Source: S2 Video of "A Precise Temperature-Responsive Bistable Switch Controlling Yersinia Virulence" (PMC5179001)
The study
The authors examine, cell by cell, how this intestinal pathogen expresses RovA, a temperature-sensing regulator of virulence that acts on its own promoter, using fluorescent reporters, flow cytometry, mathematical models and mouse infection.

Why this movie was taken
It is one of three live-imaging videos following individual bacteria and their descendants at a constant 32°C, between the 25°C and 37°C used elsewhere. The bacteria carry a plasmid with the rovA promoter driving eGFP-LVA (green), a GFP with reduced stability, so green reports recent rovA promoter activity. Grey is the transmitted-light (phase-contrast) image, which shows all cells, green or not. Bacteria lie under a thin LB-agar block; 40x oil objective. One panel, starting from single cells or cell doublets. The printed clock runs from 00:00:00 to 06:00:00 (360 min). The caption gives 12 min intervals, but 25 frames over 6 h would be about 15 min each. No scale bar.

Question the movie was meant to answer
At constant 32°C, how does rovA reporter expression behave over time in individual bacteria and their descendants?

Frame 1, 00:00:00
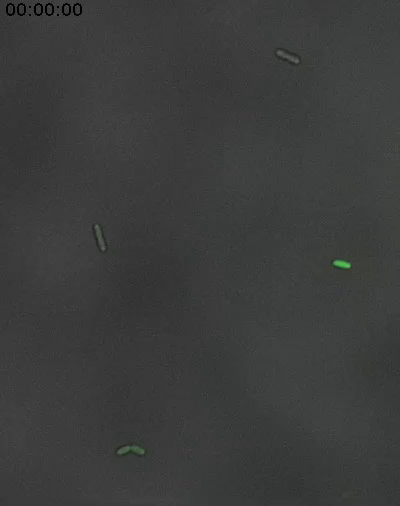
These are four founders of *Yersinia pseudotuberculosis*, single rods or doublets, held under nutrient agar where they can grow into separate families. From other work, RovA is a dimeric DNA-binding protein of the MarR/SlyA family that activates the invasin gene and its own promoter by countering H-NS silencing. RovA is itself the thermometer: at 25°C it binds DNA well, while at 37°C it changes shape, binds poorly and is degraded by Lon protease. At 32°C the self-activating loop should sit between these extremes, where small differences in RovA between cells could be amplified into distinct ON and OFF states. The experiment tests whether such states exist, and whether they switch or are inherited. Because proteases recognise the LVA tag, eGFP should fade by degradation as well as by dilution at division if the promoter shuts down.

The founders already differ at the same temperature: one short rod has strong rovA reporter signal, a doublet bent at its division site has a weaker signal in both halves, and two longer rods show little or none. Their earlier culture probably set these levels, and plasmid copy number could contribute. A single frame cannot tell active transcription from leftover eGFP.

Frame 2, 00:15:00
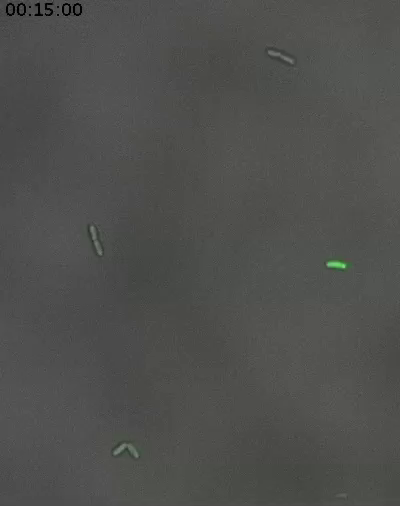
The founders are growing and completing division at 32°C with no long lag, so the agar is supporting metabolism. The bright rod and both dim rods have lengthened modestly. Each dim rod now shows a midcell constriction, where FtsZ-directed septum synthesis is probably splitting it into two daughters. The doublet's halves fold more sharply around their shared pole, probably because their new poles are separating unevenly while agar friction resists their elongation.

The rovA reporter difference persists: the short rod remains strongly fluorescent while the dim rods divide without visibly turning on. With an unstable eGFP, this suggests continued synthesis in the bright cell, though 15 minutes is too short to exclude leftover protein. The doublet looks less fluorescent, perhaps as degradation and growth outpace synthesis, but the brighter transmitted-light background could also mask its weak signal. A faint possible fifth cell at the lower edge is too indistinct to score.

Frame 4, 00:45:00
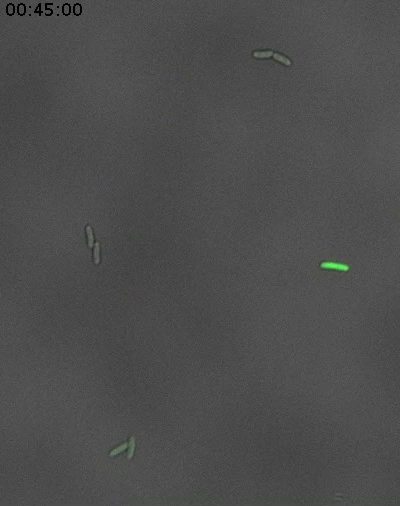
The bright rod is now probably making new eGFP, not just carrying old protein. It has lengthened by roughly 40% since 15 minutes, without a clear septum, yet its signal has risen along the whole cell. Growth alone should have diluted the reporter, and proteolysis of the LVA-tagged protein should have lowered it further. An active rovA promoter, plausibly sustained by RovA's self-activation, is the simplest explanation, although late maturation of existing eGFP could add some signal.

The two dim founders have become distinct sister pairs. One pair kinks at its junction, while in the other the sisters have begun to slip past each other, probably as elongating cells push against agar and their new poles lose their attachment. All four daughters remain dim, so growth and division alone have not switched the promoter on.

The folded doublet's sisters also slide past each other. Both keep a weak signal, partly recovered from the dip at 15 minutes but still below the starting level, so that dip was probably part imaging and part real. Slow synthesis here seems roughly to balance loss and growth at a low level.

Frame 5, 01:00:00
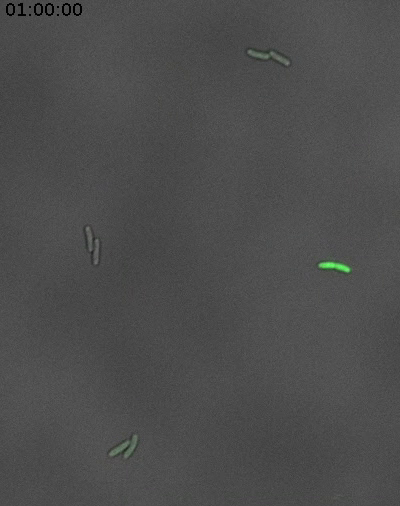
The bright founder is now dividing, and it passes its reporter state to both halves. A narrow waist and slight bend have appeared at midcell, where the septum is probably closing, and eGFP is about equally strong on either side. The cytoplasm is probably carrying similar amounts of RovA, reporter and plasmid into each daughter, so both could start with the feedback loop engaged. Until the septum seals, however, the halves may still share cytoplasm, so equal brightness is not yet evidence of independent, inherited expression. This founder was the shortest at the start, so its later division probably reflects its cell-cycle stage rather than a cost of rovA expression.

The other three sister pairs keep elongating and sliding alongside each other without a clear rise in signal. The doublet stays weakly fluorescent, and the end-to-end kinked pair may have a trace above the darkest pair, hinting at graded low expression rather than a uniform OFF state.

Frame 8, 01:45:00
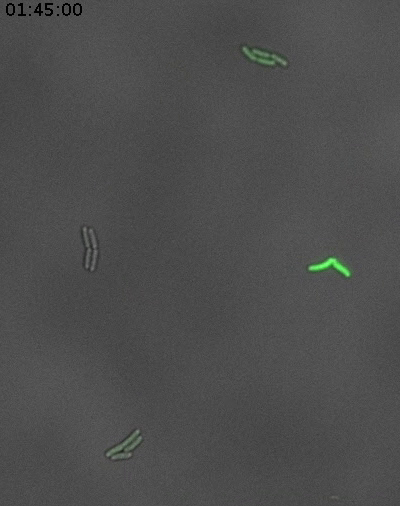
The bright lineage is keeping its rovA promoter active across cell division. The two halves have folded into a sharp bend at their shared pole, so the septum has probably closed, and each has elongated without losing eGFP. As separate compartments, both must be replacing degraded and diluted reporter, which fits an inherited, self-sustaining RovA loop.

The dim families have begun a second round of division. The darkest has become four rods in two side-by-side files, still without visible signal, so low expression is inherited too. The former doublet's family keeps its weak signal as its cells divide and slide apart. The once-kinked pair has become four cells, all slightly brighter than their mothers, suggesting modest promoter activity rising at constant temperature, well short of the bright state.

The bright family still has two cells and has lengthened by roughly 45%, against about 60% in the dim families. I earlier favoured cell-cycle stage for its late division; a growth cost of rovA or reporter expression now deserves equal consideration.

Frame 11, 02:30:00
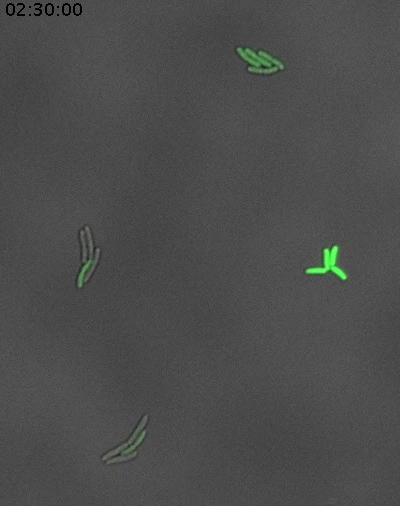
Individual bacteria are now leaving their family's expression state, so 32°C permits switching as well as inheritance. In the darkest family one of four cells has brightened steadily along its length, while its relatives, probably including the end-to-end sister, stay dim. Shared temperature and ancestry make a chance event inside the cell likely, perhaps a burst that lifts RovA enough to relieve H-NS silencing and engage its feedback. A plasmid copy-number difference could also contribute.

Heterogeneity is growing elsewhere too. In the former doublet's family, one inner cell has become brighter while the others look dimmer, as if synthesis there no longer matches reporter loss. The once-kinked pair's family continues to brighten, except for one lagging cell.

The bright pair has bent at both midcells and split into four strongly fluorescent rods, carrying its state through a second division. Its length grew by roughly 60%, at least matching the darkest family, so the growth cost I raised earlier is less likely.

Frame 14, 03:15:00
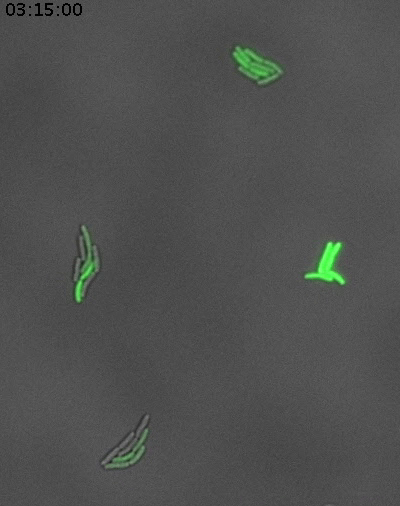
The rovA-active state in the darkest family has outlived its founder's division: the cell that switched on earlier has split, and both end-to-end daughters are brighter still. Division should halve RovA without changing its concentration, so a self-activating loop could carry on in each daughter, while continued synthesis outpaces loss of the unstable eGFP. A second, slower rise appears in the long cell at the family's opposite end, but close neighbours stay dim, which argues against a shared local cue.

In the former doublet's family, the outer cell I described as fading has divided into two brightening daughters, so its low expression was reversible; the opposite file remains dim. The once-kinked pair's family now has about eight cells, brightest in its core and at one end, and dimmer along one edge.

The bright lineage keeps its strong signal in four elongating rods with no clear third division. This fits its later cell-cycle phase, and near-saturated signal would hide further increases.

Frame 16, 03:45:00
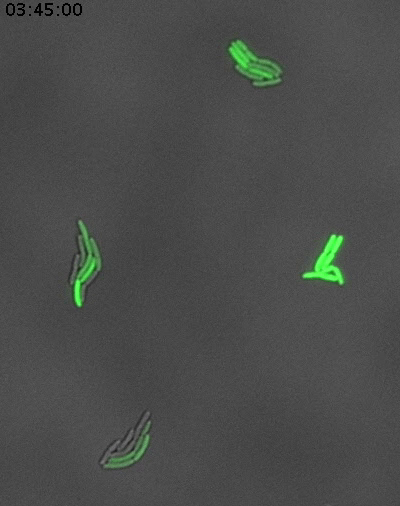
Switching to higher rovA expression is spreading through the darkest family, but cell by cell. The long cell that was slowly rising has divided; both daughters are brighter, and the one lying against the active inner sister now approaches it. On the family's other side a nearly dark rod now carries a weak reporter signal, while rods on the opposite flank stay dim. Glare from the bright cells is an unlikely cause, because a rod touching the brightest one remains dark. The terminal active sister now outshines its inner sister, so the cells inherit an active state but probably tune its strength independently, through noise in RovA or plasmid dose.

In the former doublet's family, the outer file is brighter and the inner file still dark; this split along lines of descent points to inherited states. The once-kinked pair's family intensifies most in its end cluster, so its gradual rise is becoming uneven.

The bright lineage is entering its third division. Its paired rods have notched and kinked at midcell and another has arched sharply, probably buckling at its septum, yet every segment stays strongly fluorescent.

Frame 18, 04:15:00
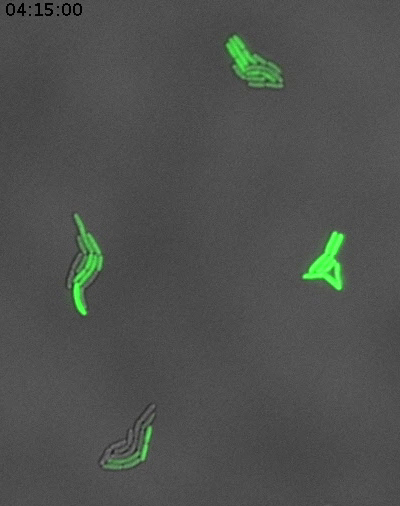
Cells are now diverging within sub-lineages, so ancestry biases rovA expression without fixing it. In the former doublet's family, two end-to-end sisters at one end of the outer file have brightened sharply over two successive frames, while the rest of that file stays weak and the inner file dark. Descendants of the cell that rose first, at 02:30, have also parted: one branch keeps a moderate signal, while the other, pressed against the dark file, has faded almost to its level. This amends my inherited split: relatives probably started with similar low RovA, and only some crossed the level at which feedback outruns loss.

The once-kinked pair's end cluster stays brightest but has nearly stopped rising, and a bright core cell dimmed as it grew and divided. Synthesis there probably no longer keeps pace with reporter proteolysis and dilution, so the earlier rise was not a uniform march to ON.

In the darkest family, the terminal active cell elongates and stays brightest. The rods on the flank that was weak at 03:45 have divided and now fluoresce clearly, nearly matching the active files beside them. Most of the opposite flank and the rod touching the terminal cell remain dark, so activation is widespread but still selective. The bright lineage's segments push apart around a triangular gap, all still strongly fluorescent, with no visible switch-off.

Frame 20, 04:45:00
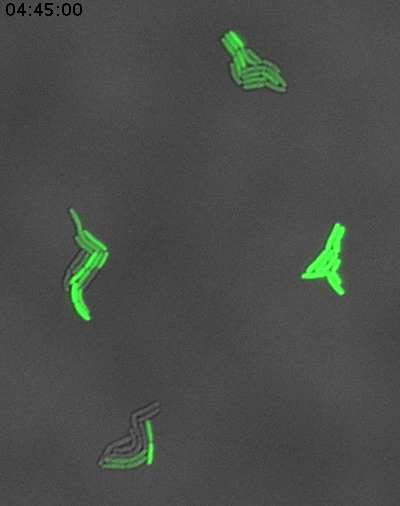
Sister cells that recently shared cytoplasm are now drifting apart in rovA expression, so the active state is inherited but not locked. In the former doublet's family, the two bright end-to-end sisters were similar 30 minutes ago; now one has grown stronger while the other, after brightening briefly, has dimmed as it elongated. Its synthesis has probably fallen below the rate of proteolysis and dilution, perhaps because RovA or plasmid dose slipped. The last trace of reporter in the failing branch of the 02:30 cell has also gone.

The once-kinked pair's end cluster no longer brightens together: one or two end cells stay strong while their neighbours weaken, which makes its earlier rise look more like a set of transient excursions.

In the darkest family, the terminal active cell has divided into two strongly fluorescent daughters. Its inner sister's descendants have instead begun to dim, and the file descended from the long cell now outshines them, so even the first cell to switch on has daughters with different fates. The rod beside the terminal pair has gained weak signal, though some could be glare. The bright lineage's cells fold and slide together, all still strongly fluorescent, but their signal is near the display ceiling, so an early decline would not show.

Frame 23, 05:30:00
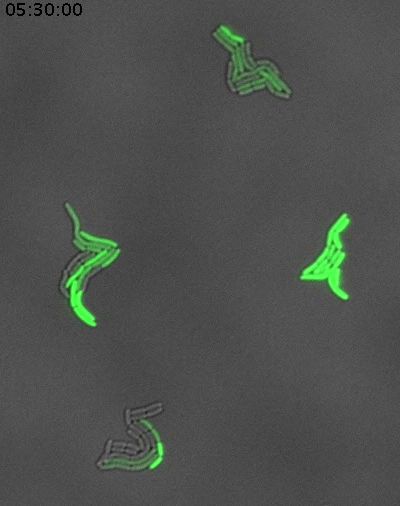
Sister bacteria that had drifted apart in rovA expression now pass their different states to their own daughters. In the former doublet's family, the bright cell has divided into two strongly fluorescent rods, bent at the new septum, while its end-to-end sister keeps fading and is dividing into two weak halves. The dark cells also divide without turning on. The fading is gradual, as expected if low synthesis lets proteolysis and dilution slowly drain the unstable reporter.

The once-kinked pair's family is losing expression: its end cluster dims until mainly one edge stays strong, and much of the core fades. Intermediate RovA levels probably cannot sustain the feedback in most of these cells.

The darkest family is splitting. The rod beside the terminal daughters, whose signal I thought might be partly glare, rises to match them, so it has truly activated. Its end-to-end neighbour, probably its sister, stays dark. Further in, the descendants of the first switched cell's inner daughter have dropped to roughly half their peak, and the file that outshone them has started down too.

Even the bright lineage is no longer uniform. Its central rods have begun to dim while relatives at both ends stay strong, the first visible loss there. Synthesis in those rods has probably slipped below reporter loss, and it may have slipped earlier, hidden by saturation.

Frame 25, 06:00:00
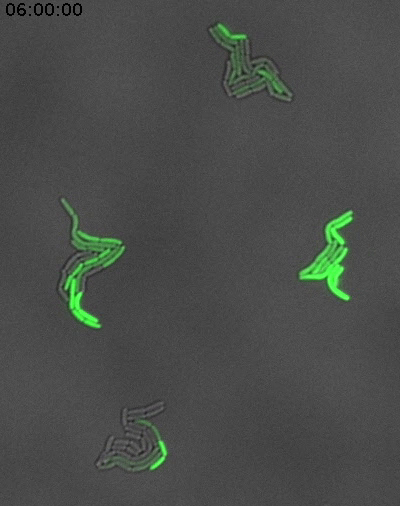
The loss of uniformity in the bright lineage has become plain: its central rods are now far dimmer than relatives at both ends, which stay strongly fluorescent. Synthesis in the central cells has probably slipped below reporter proteolysis and dilution, so strong expression carried through several divisions can still be lost. Photobleaching could contribute, but equally bright cells elsewhere hold their signal under the same exposure.

In the former doublet's family, the two bright daughters elongate and nearly hold their level. The daughters of their mother's dimming sister have dropped to about a quarter of that, and the weak files beside them keep fading. The once-kinked pair's family keeps draining except at one edge and in a few core cells. In the darkest family only the terminal group stays strong; the active files and the flank that rose by 04:15 are dimming as they divide, beside rods that stayed dark.

Over six hours at constant 32°C, rovA reporter expression was thus heritable for several divisions yet reversible, with cells switching up and down individually. Noise in RovA feedback probably drives this, though reporter-plasmid dose remains an alternative. The late fading in all four families may also reflect something shared, such as changing nutrients.

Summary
RovA activates its own promoter. From other work, warming weakens its DNA binding and exposes it to Lon protease [PMC2676509], so at 32°C the loop should be poised where small differences in RovA matter. The eGFP-LVA reporter shows the balance of synthesis against proteolysis and dilution by growth. Four founders began at different levels (00:00) and grew into families. The bright founder's descendants stayed strongly fluorescent until about 05:15, when central cells began to dim. The darkest family was uniformly dim until one cell brightened from 02:00; that state passed to both daughters by 03:15, other cells followed, and one flank was clearly active by 04:15. The first cell's daughters then parted: the terminal line stayed strong while the inner line faded from 04:45. The once-kinked pair's family rose broadly by 03:15, peaked near 04:30 and had mostly faded by 06:00. In the former doublet's family, two outer sisters brightened sharply by 04:15; by 05:30 one had bright daughters and the other weak ones, while most relatives were weak or dark. Feedback plus molecular noise probably explains this, but the movie measures neither directly.

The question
At constant 32°C, rovA reporter expression is heterogeneous, persists across divisions, and can switch either way in individual cells. The bright lineage from 00:00 to 05:00 shows persistence, and the darkest family between 01:45 and 03:15 shows switching up. The once-kinked pair's family between 04:30 and 06:00, and one of the former doublet's outer sisters after 04:30, show switching down. Neighbours in the same family differ, so a temperature change is not required. The movie answers the descriptive question clearly, but the mechanism only partly. Many cells are intermediate, so two discrete stable states are not proven. Only four families were followed, the brightest cells are saturated, plasmid dose is uncontrolled, and there is no 25°C or 37°C comparison here.

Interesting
First, strongly active cells often lie at family ends or edges (04:15 and 06:00). Old-pole inheritance or a local surface effect could bias RovA levels. Confidence is low, because relatives stay adjacent and edge cells are sometimes dark. Tracking pole age and position across many families, with a constitutive second reporter, would test it.

Second, expression in the once-kinked pair's family rises and falls over several generations, with relatives partly in step. This may be a slow pulse inherited through shared RovA or plasmid dose, rather than a stable ON state. Confidence is moderate for the pattern and low for the cause. A chromosomal reporter beside a constitutive control, with and without RovA autoregulation, would separate these.

Third, the total reporter signal of all four families peaks between about 04:30 and 05:30 and then falls, although the cells keep growing. A shared cause, such as changing nutrients or oxygen under the agar, or bleaching, could add to individual switching. Confidence is low, because a few bright cells hold their level throughout, and in a companion movie at 32°C two families keep brightening to 05:48. A constitutive reporter in the same cells and a reduced-exposure control would test it.

